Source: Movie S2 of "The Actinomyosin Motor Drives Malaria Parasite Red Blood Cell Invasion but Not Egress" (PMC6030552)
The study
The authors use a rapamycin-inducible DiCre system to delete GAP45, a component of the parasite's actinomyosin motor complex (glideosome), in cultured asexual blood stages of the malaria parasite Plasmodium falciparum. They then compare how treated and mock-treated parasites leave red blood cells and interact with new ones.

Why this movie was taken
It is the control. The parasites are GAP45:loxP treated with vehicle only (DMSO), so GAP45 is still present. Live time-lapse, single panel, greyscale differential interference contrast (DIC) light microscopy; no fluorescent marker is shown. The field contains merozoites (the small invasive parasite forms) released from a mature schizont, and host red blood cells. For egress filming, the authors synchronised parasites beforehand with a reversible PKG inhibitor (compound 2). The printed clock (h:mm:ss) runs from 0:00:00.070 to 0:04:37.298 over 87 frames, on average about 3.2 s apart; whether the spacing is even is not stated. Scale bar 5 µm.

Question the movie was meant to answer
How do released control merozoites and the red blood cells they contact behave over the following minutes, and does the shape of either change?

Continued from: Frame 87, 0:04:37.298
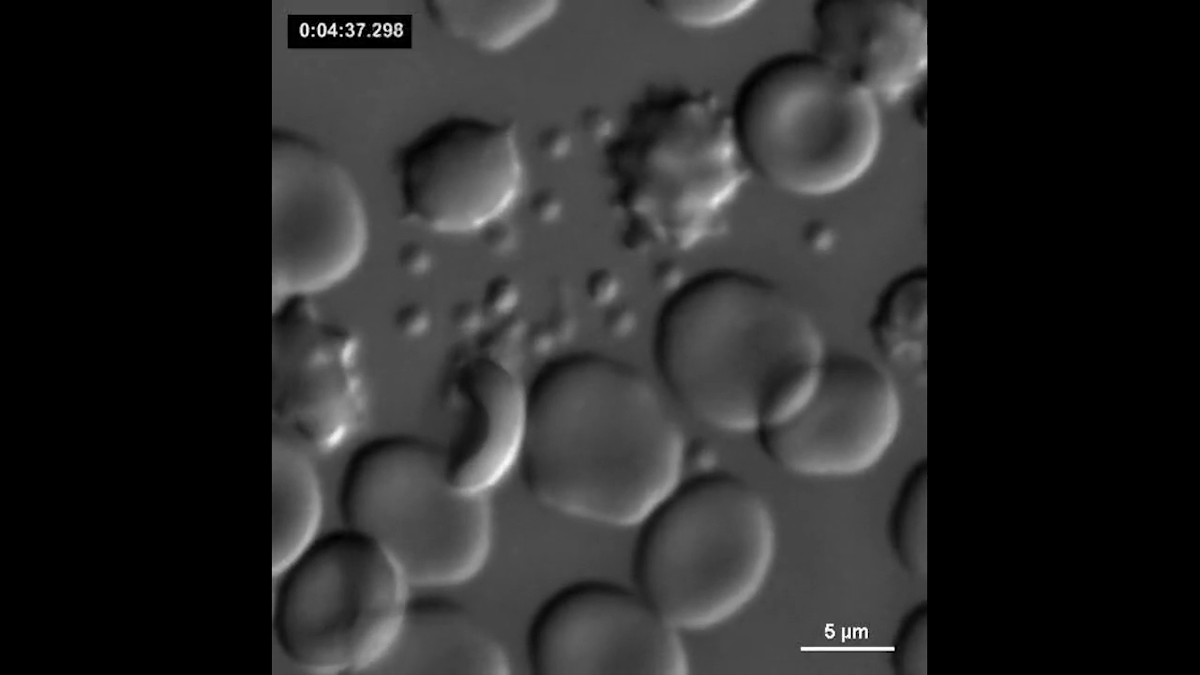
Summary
Free *P. falciparum* merozoites must grip a red cell, reorient, secrete rhoptry proteins and drive themselves inside with an actin-myosin motor, which GAP45 anchors. In these GAP45-positive controls, twenty or more merozoites were already free at 0 s. Most contacts were brief and left hosts smooth, including those on the central cell. The upper-left cell changed shape repeatedly from 3 to 43 s. Its creases and angular folds (9.5, 24.7 s) suggest parasite pulling, although tipping explains some poses. One merozoite then sat on its outer margin for about 100 s, and a second probably reached its face by 136.8 s. The cell buckled by 149.9 s, the marginal merozoite ceased to be distinguishable, and the cell turned spiky between 156.3 and 159.5 s; it was partly rounded, still with a few points, by 277 s. Rhoptry discharge followed by ion and water loss is the likely, unseen cause. On the large right-hand cell, a merozoite attached in one place for more than a minute shrank to a dot and vanished between 149.9 and 182 s, the clip's best case of entry. Many merozoites remained outside at the end.

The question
The movie answers partly. Host shape clearly changes: the upper-left cell goes from a smooth oval (0 s) through ridges and folds (18.6, 24.7, 149.9 s) to an echinocyte (159.5 s), then partly recovers (277 s). Most other contacted hosts stay smooth; the curved cell lost its hooked end at 55–70 s as merozoites met it and then held a stable bend that may be largely pose. Resolvable free merozoites remain compact and rounded from first frame to last, with no sustained shape change. Some shift by microns or leave their hosts, while others stay fixed. Entry is probable on the right-hand cell and possible on the upper-left one, but no internal parasite is resolved. In the paper's GAP45-deleted movie, attached merozoites stay visible on their hosts for minutes without shrinking, and a host can still spike. That contrast fits a motor needed for entry but not for spiking, though two clips cannot establish it.

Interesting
1. The upper-left host spiked abruptly, within about 10 s of its late buckling, although earlier deformations had passed without spiking. In other work spiking starts on average 31–38 s after entry is complete, and follows even when the motor is blocked (PMC4344246), so discharge from an attached parasite may have triggered it. The sequence is clear, but the cause, and which of its two merozoites acted, is uncertain. Test with calcium-indicator-loaded hosts, a rhoptry-discharge reporter and antibodies blocking RH5-basigin binding.

2. The right-hand cell's merozoite held its place for over a minute, then shrank on the spot over about 30 s while neighbouring parasites stayed sharp, without host buckling or spiking at that time. This is probably slow, end-on entry; a parasite lifting off straight out of focus is the main alternative. Confidence is moderate. Test with fluorescent parasites, labelled host membrane and fast three-dimensional imaging, then follow the host for a ring-stage parasite.

3. Before that, two merozoites on this cell separated by about 3 µm in 3 s, and one left. Early adhesion may permit gliding, or just loosely tethered diffusion. Their mobility is fairly certain, the mechanism is not. Test by faster tracking with and without cytochalasin D, comparing directional persistence.

